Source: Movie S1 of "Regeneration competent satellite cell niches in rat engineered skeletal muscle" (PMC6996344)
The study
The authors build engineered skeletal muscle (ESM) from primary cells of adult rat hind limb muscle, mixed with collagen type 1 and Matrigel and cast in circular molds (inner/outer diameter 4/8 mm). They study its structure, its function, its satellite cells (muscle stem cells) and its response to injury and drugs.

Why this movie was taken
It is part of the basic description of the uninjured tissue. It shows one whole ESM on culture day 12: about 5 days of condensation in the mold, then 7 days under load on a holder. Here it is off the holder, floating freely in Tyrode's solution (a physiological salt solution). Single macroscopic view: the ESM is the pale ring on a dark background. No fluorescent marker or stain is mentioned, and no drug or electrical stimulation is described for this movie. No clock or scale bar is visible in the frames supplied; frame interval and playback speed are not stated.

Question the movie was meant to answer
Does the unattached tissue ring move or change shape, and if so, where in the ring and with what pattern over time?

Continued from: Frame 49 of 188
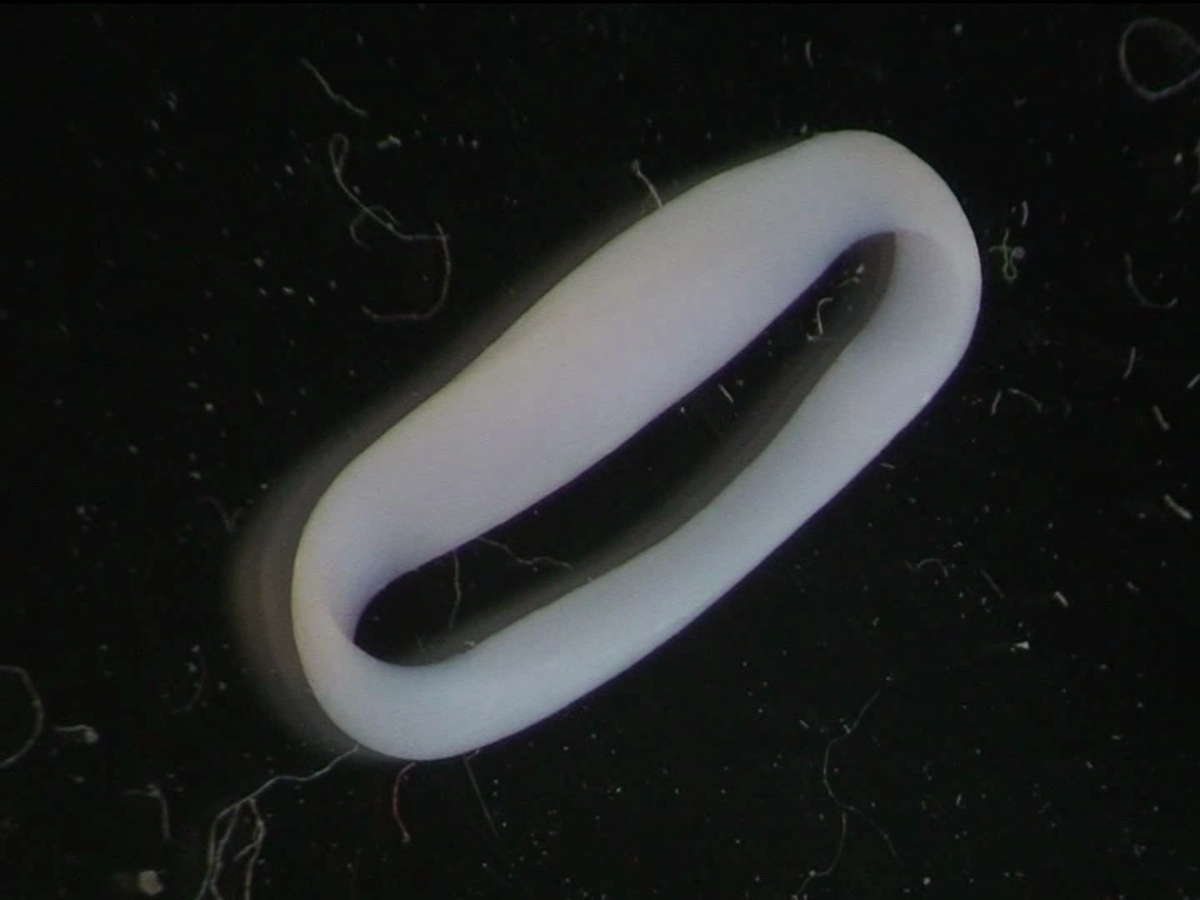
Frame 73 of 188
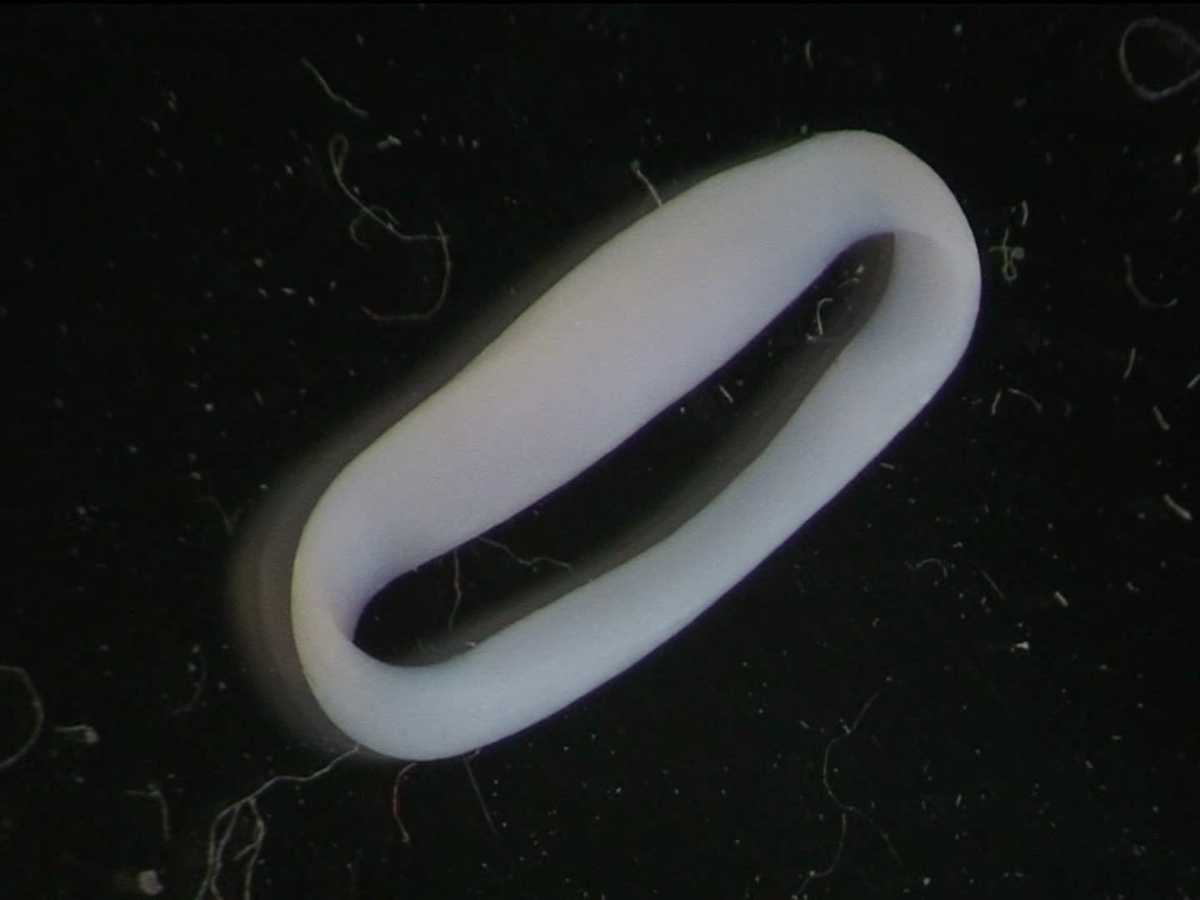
The muscle ring makes no second large contraction, but it is not silent. The slow creep has nearly ended, and on top of it the opening widens twice, peaking near frames 59 and 73. Each time it rises within two or three frames and settles over the next few. The change is about 1% of the opening, far too small to notice against the first twitch. At frame 59 the arms bow slightly apart while the far rounded end draws in a little; the surrounding debris does not move with it.

A minority of myotubes is probably firing while the rest are quiet, as in fibrillation. In denervated muscle fibers, fibrillation comes from spontaneous opening of voltage-gated sodium channels (PMC4273590), and these myotubes also lack a motor nerve. Their weak pull could spread the arms if it acts mainly near the outer side or the ends. A short dip in steady tension would widen the opening too, and a gentle, regular movement of the bath is not excluded.

Apart from this, both arms and ends keep the shape they returned to, so resting tension and matrix stiffness appear balanced.

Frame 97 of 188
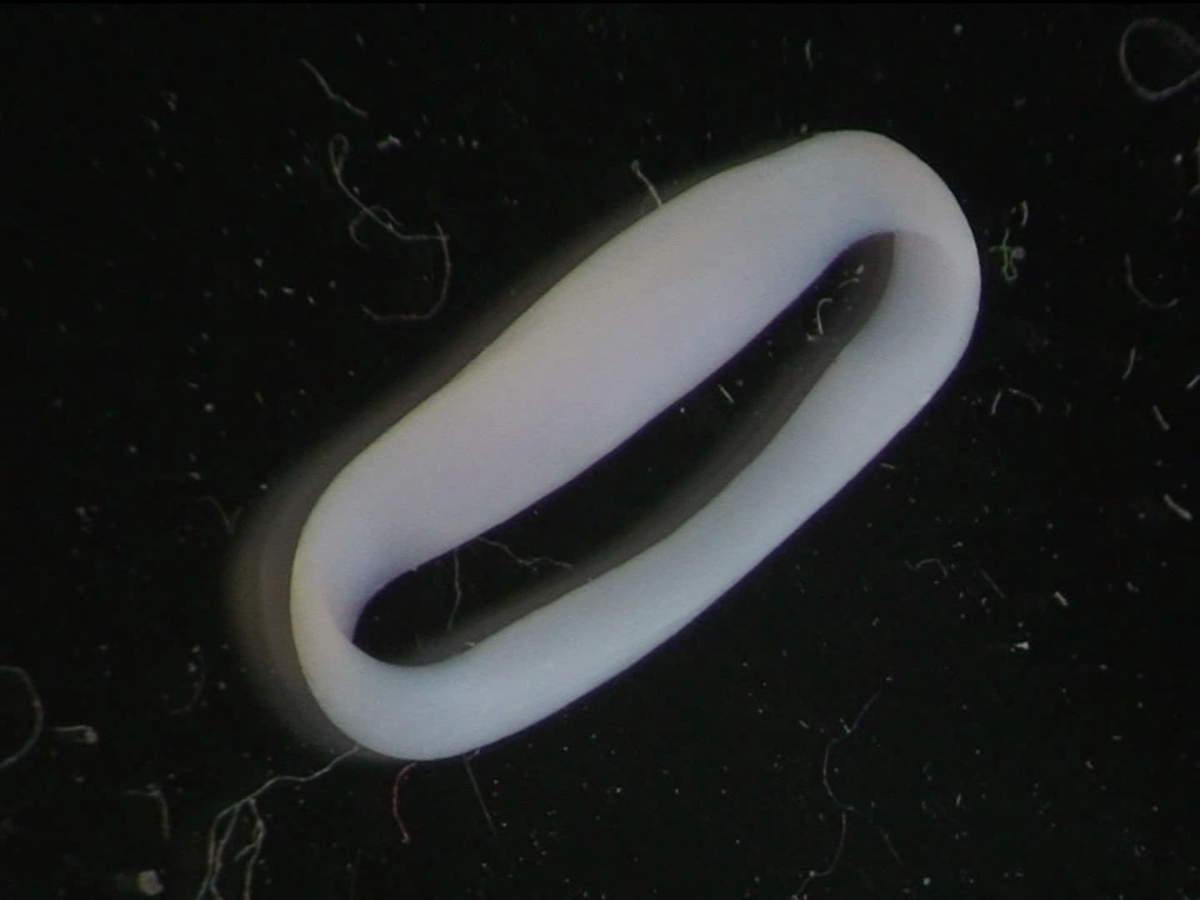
The muscle ring stays free of large contractions through frame 97, and its faint flutter weakens. One small widening of the opening appears near frame 86, about 13 frames after the last and less than half its size, with a slight shift of the rounded ends. Both arms otherwise keep their contours.

The regular spacing is what a small set of myotubes would produce if their membranes drifted back to threshold after each firing. In contrast, the strong twitch has not recurred, so most myotubes have probably stayed near resting potential with low calcium. Recruitment thus seems to come in two grades: a few cells acting often and weakly, and many acting together and rarely. The changing size of the flutter could reflect how many cells take part.

The quiet period is now many times longer than the first contraction, which argues against continuous beating of the whole ring. A second strong episode is still needed to judge whether the first was intrinsic, and a periodic bath movement could mimic the flutter.

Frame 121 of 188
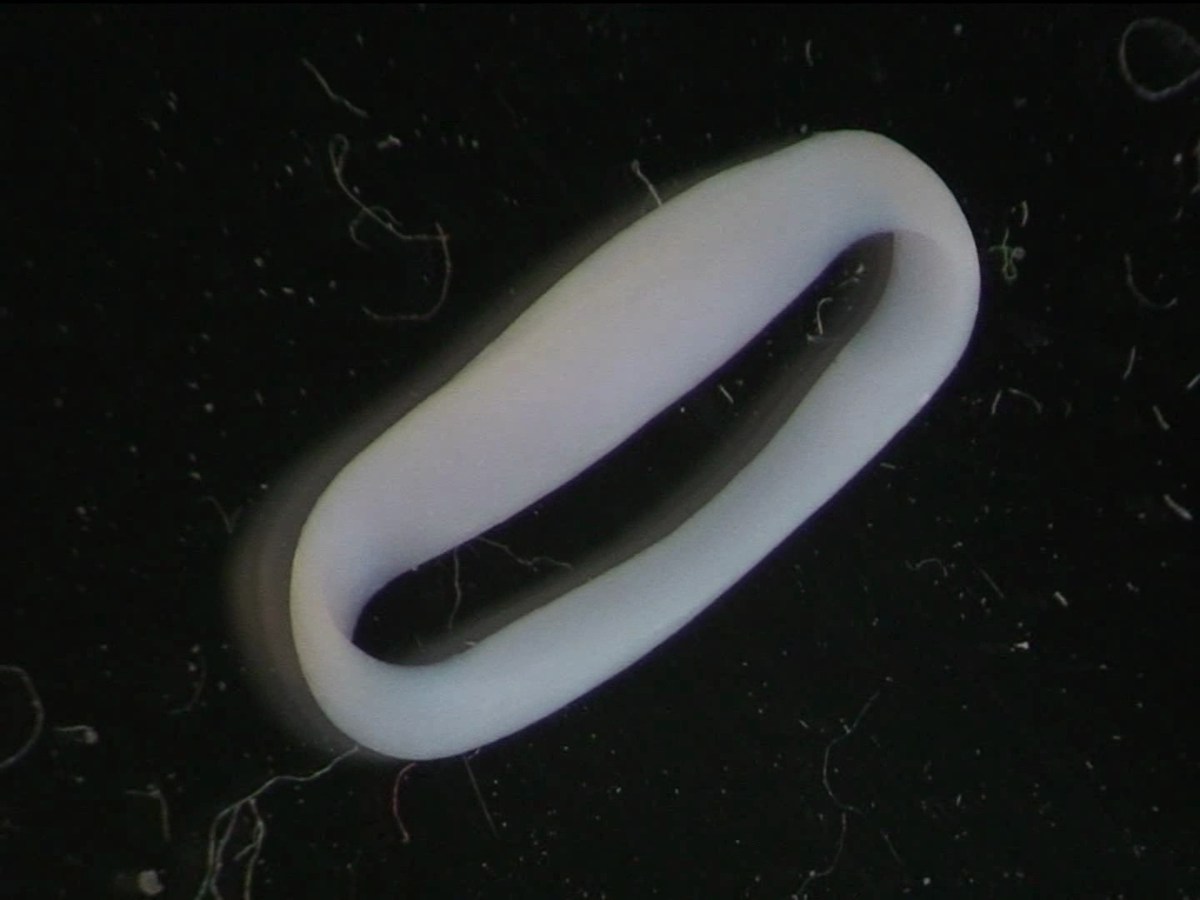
The muscle ring keeps up its faint, regular flutter and makes no large contraction through frame 121. The opening widens by roughly half a percent near frames 100 and 113, again 13 to 14 frames apart, and returns each time; both arms move together as smooth curves, without local dimples.

The pause in strong twitches is unlikely to be simple refractoriness: in skeletal muscle generally, the membrane can fire again within milliseconds, well before a twitch is over. The flutter points the same way, because it suggests that some myotubes still fire. More probably, the larger population is excitable but lacks a trigger, since it has no motor nerve and would depend on occasional spontaneous depolarization. The movie cannot test this, because excitability is not probed.

The ring shows no slow tightening, so there is no sign of a developing contracture or of measurable further compaction by fibroblast-like cells. Resting tension and matrix stiffness appear balanced.

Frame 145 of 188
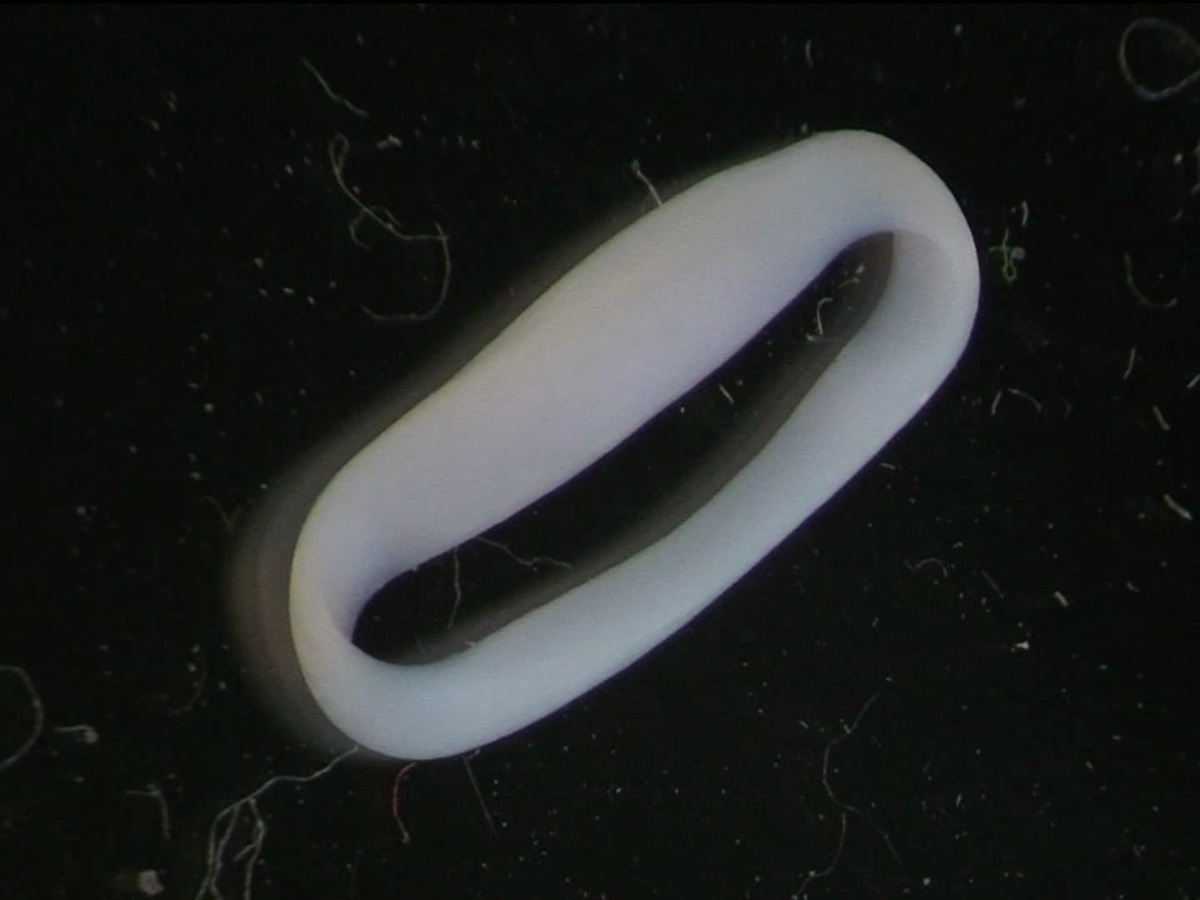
The muscle ring shows no large contraction through frame 145, but the faint flutter grows again. The opening widens near frames 126 and 140, keeping the 13- to 14-frame spacing, and the first of these follows a slight narrowing around frame 122. Each change stays at or below about 1% of the opening.

Because the spacing holds while the size varies, the timing probably comes from a steady cellular cycle, such as slow depolarization toward threshold in a few myotubes, while the number of cells that join differs from cycle to cycle. The narrowing before frame 126 suggests that different myotubes may pull the loop in opposite senses, depending on where they lie.

Muscle in general cannot push itself back to its earlier length; a load or an elastic structure must stretch it again. This ring has neither holder nor opposing muscle, so only its collagen matrix can return it after each small pulse, as it did after the twitch. The average shape is unchanged, with the narrow arm's inward bulge as it was at the start.

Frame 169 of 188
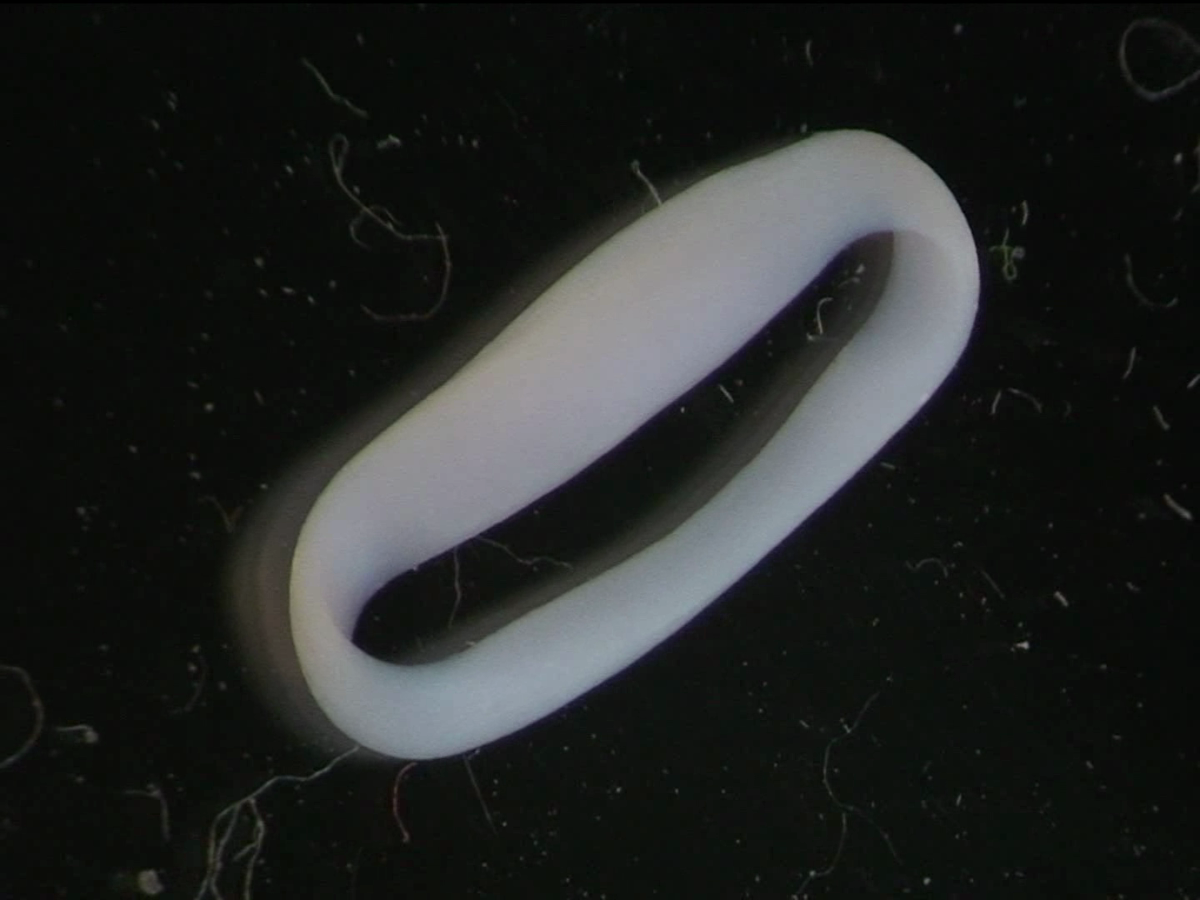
The muscle ring remains without a large contraction through frame 169. Its faint flutter continues at least once, with a small widening of the opening near frame 154, again about 14 frames after the last. Both arms, the rounded ends and the narrow arm's inward bulge keep their average form.

This long interval raises the question of how the first twitch recruited enough myotubes to bend the whole ring. Mature skeletal muscle fibers, unlike heart cells, are not electrically coupled by gap junctions, so a motor nerve normally synchronizes them. Young cultured myotubes can differ: in rat cultures, bursts of firing occurred together across many recording sites, which those authors attribute to electrical connection, possibly through unfinished fusion (PMC5095645). If a similar partial coupling exists here, activity might usually stay in a small group of cells, giving the flutter, and occasionally spread widely, giving a twitch.

Alternatively, a few large myotubes may dominate, or a common trigger such as a mechanical disturbance may act. The movie cannot separate these, and its single strong episode still shows no rhythm at that level.

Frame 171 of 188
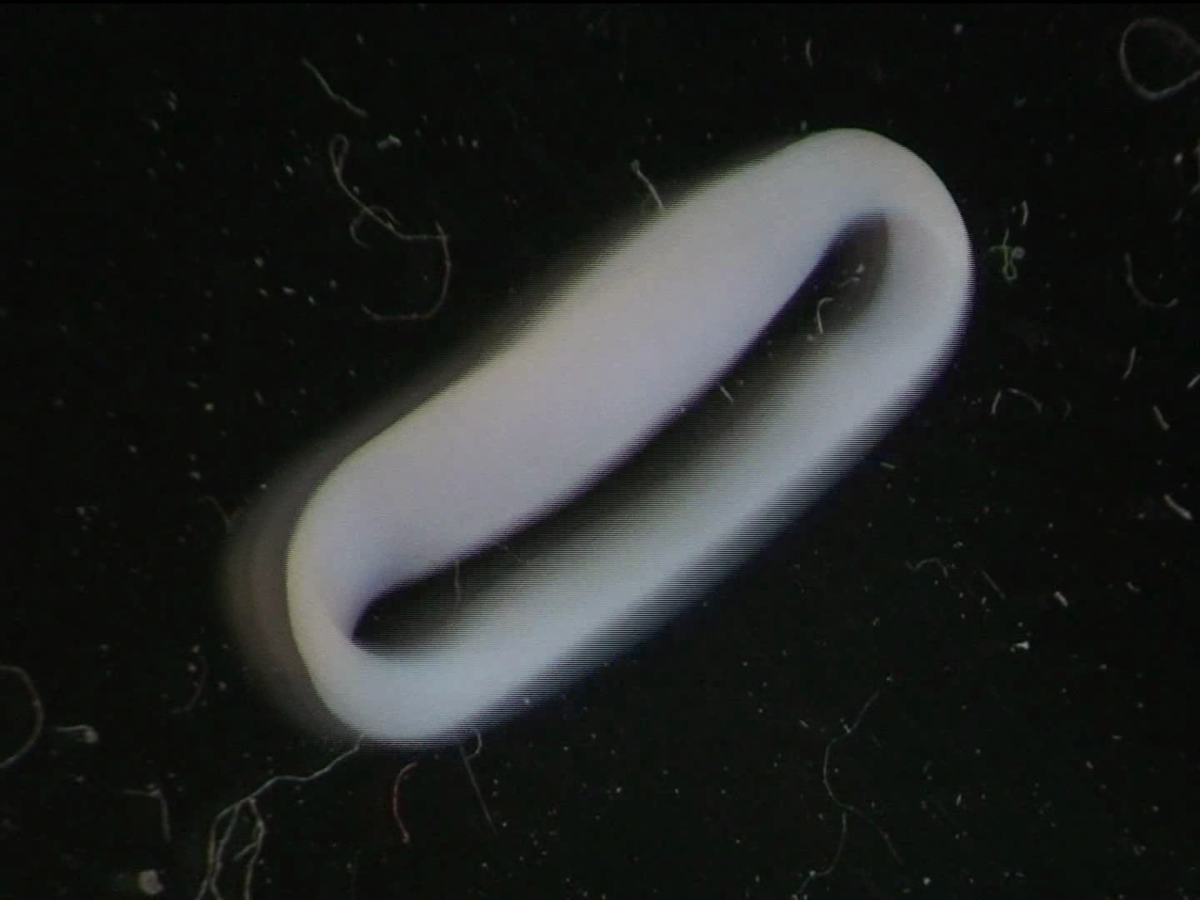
The muscle ring contracts strongly again, after a long interval with only faint flutter. At frame 170 the narrow arm's edges begin to split. By frame 171 this arm swings fast into the opening, which is already half closed, while the broad arm bows inward less, with a deeper outer dip. The rounded ends move little, so the arms converge as in the first episode.

This return shows that the myotubes remained excitable and were neither fatigued nor emptied of releasable calcium. With no stimulation described, a second convergence of this kind makes intermittent spontaneous firing the better explanation and a chance bath disturbance less likely, though a repeated disturbance is not excluded.

The repeated pattern suggests that the same myotubes are recruited together, or that the ring's geometry channels any shortening into its more flexible arm. Two strong onsets, about 152 frames apart, give one interval, not yet a rhythm. The strong splitting means the tissue is still moving, so this contraction has probably not peaked.

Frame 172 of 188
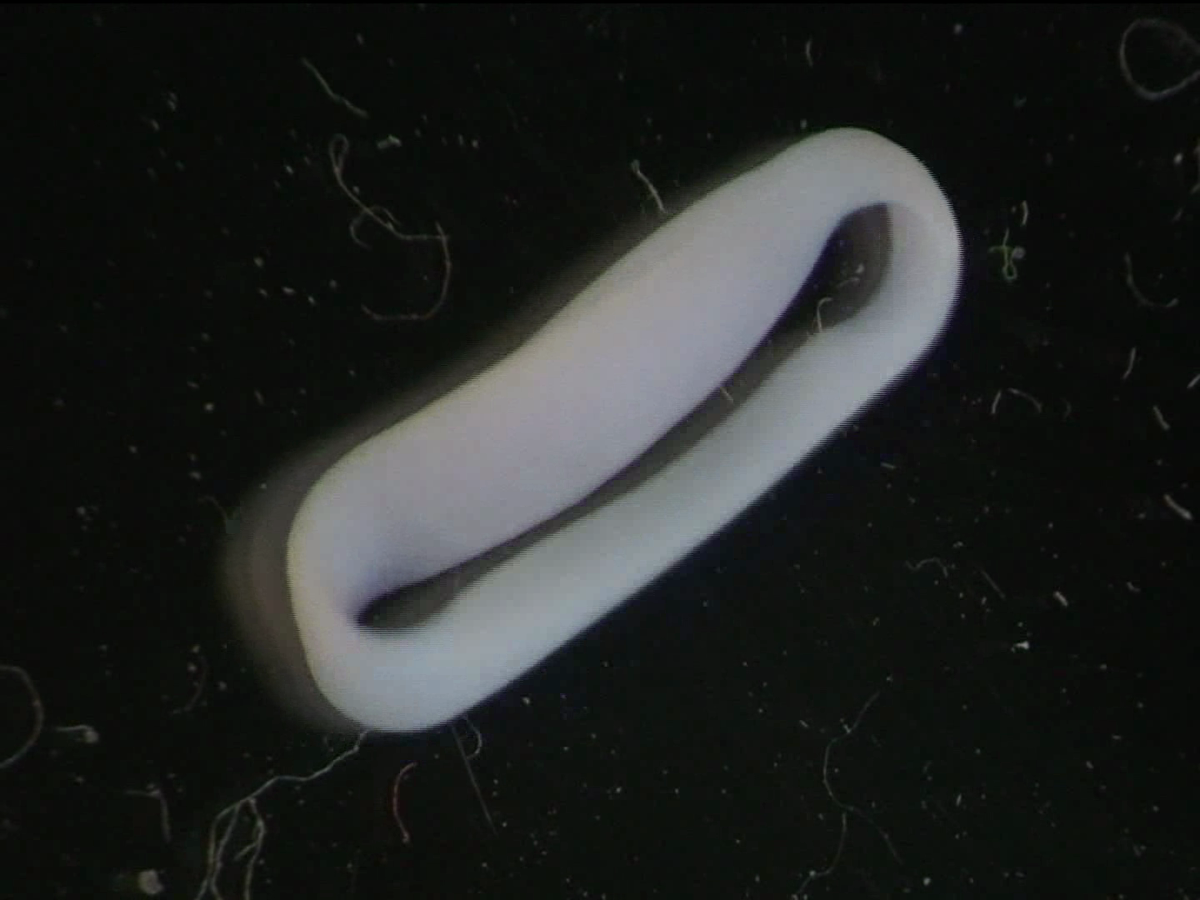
The muscle ring is nearing the peak closure of its second contraction. Between frames 171 and 172 the narrow arm closes much of the remaining gap, leaving a slit along the middle of the opening, while its outer contour becomes nearly straight. Its interlace splitting drops sharply, so it is slowing. The broad arm moves with it, making more than half of its own inward travel in this step, and both rounded ends draw in. The outline is now about 3% shorter than at rest, as expected if tissue all around the ring is shortening.

This repeats the first episode closely: onset, fast swing and closure fall on three successive frames each time, to nearly the same depth. A random bath disturbance would be unlikely to reproduce that sequence, so a coordinated burst of myotube firing, with calcium release and cross-bridge pulling, is now more probable. If frames follow ordinary interlaced video rates, the rise takes under about 0.1 s, plausible for a skeletal twitch. Similar shape alone still cannot separate the same myotubes firing again from geometry steering any force into the flexible arm.

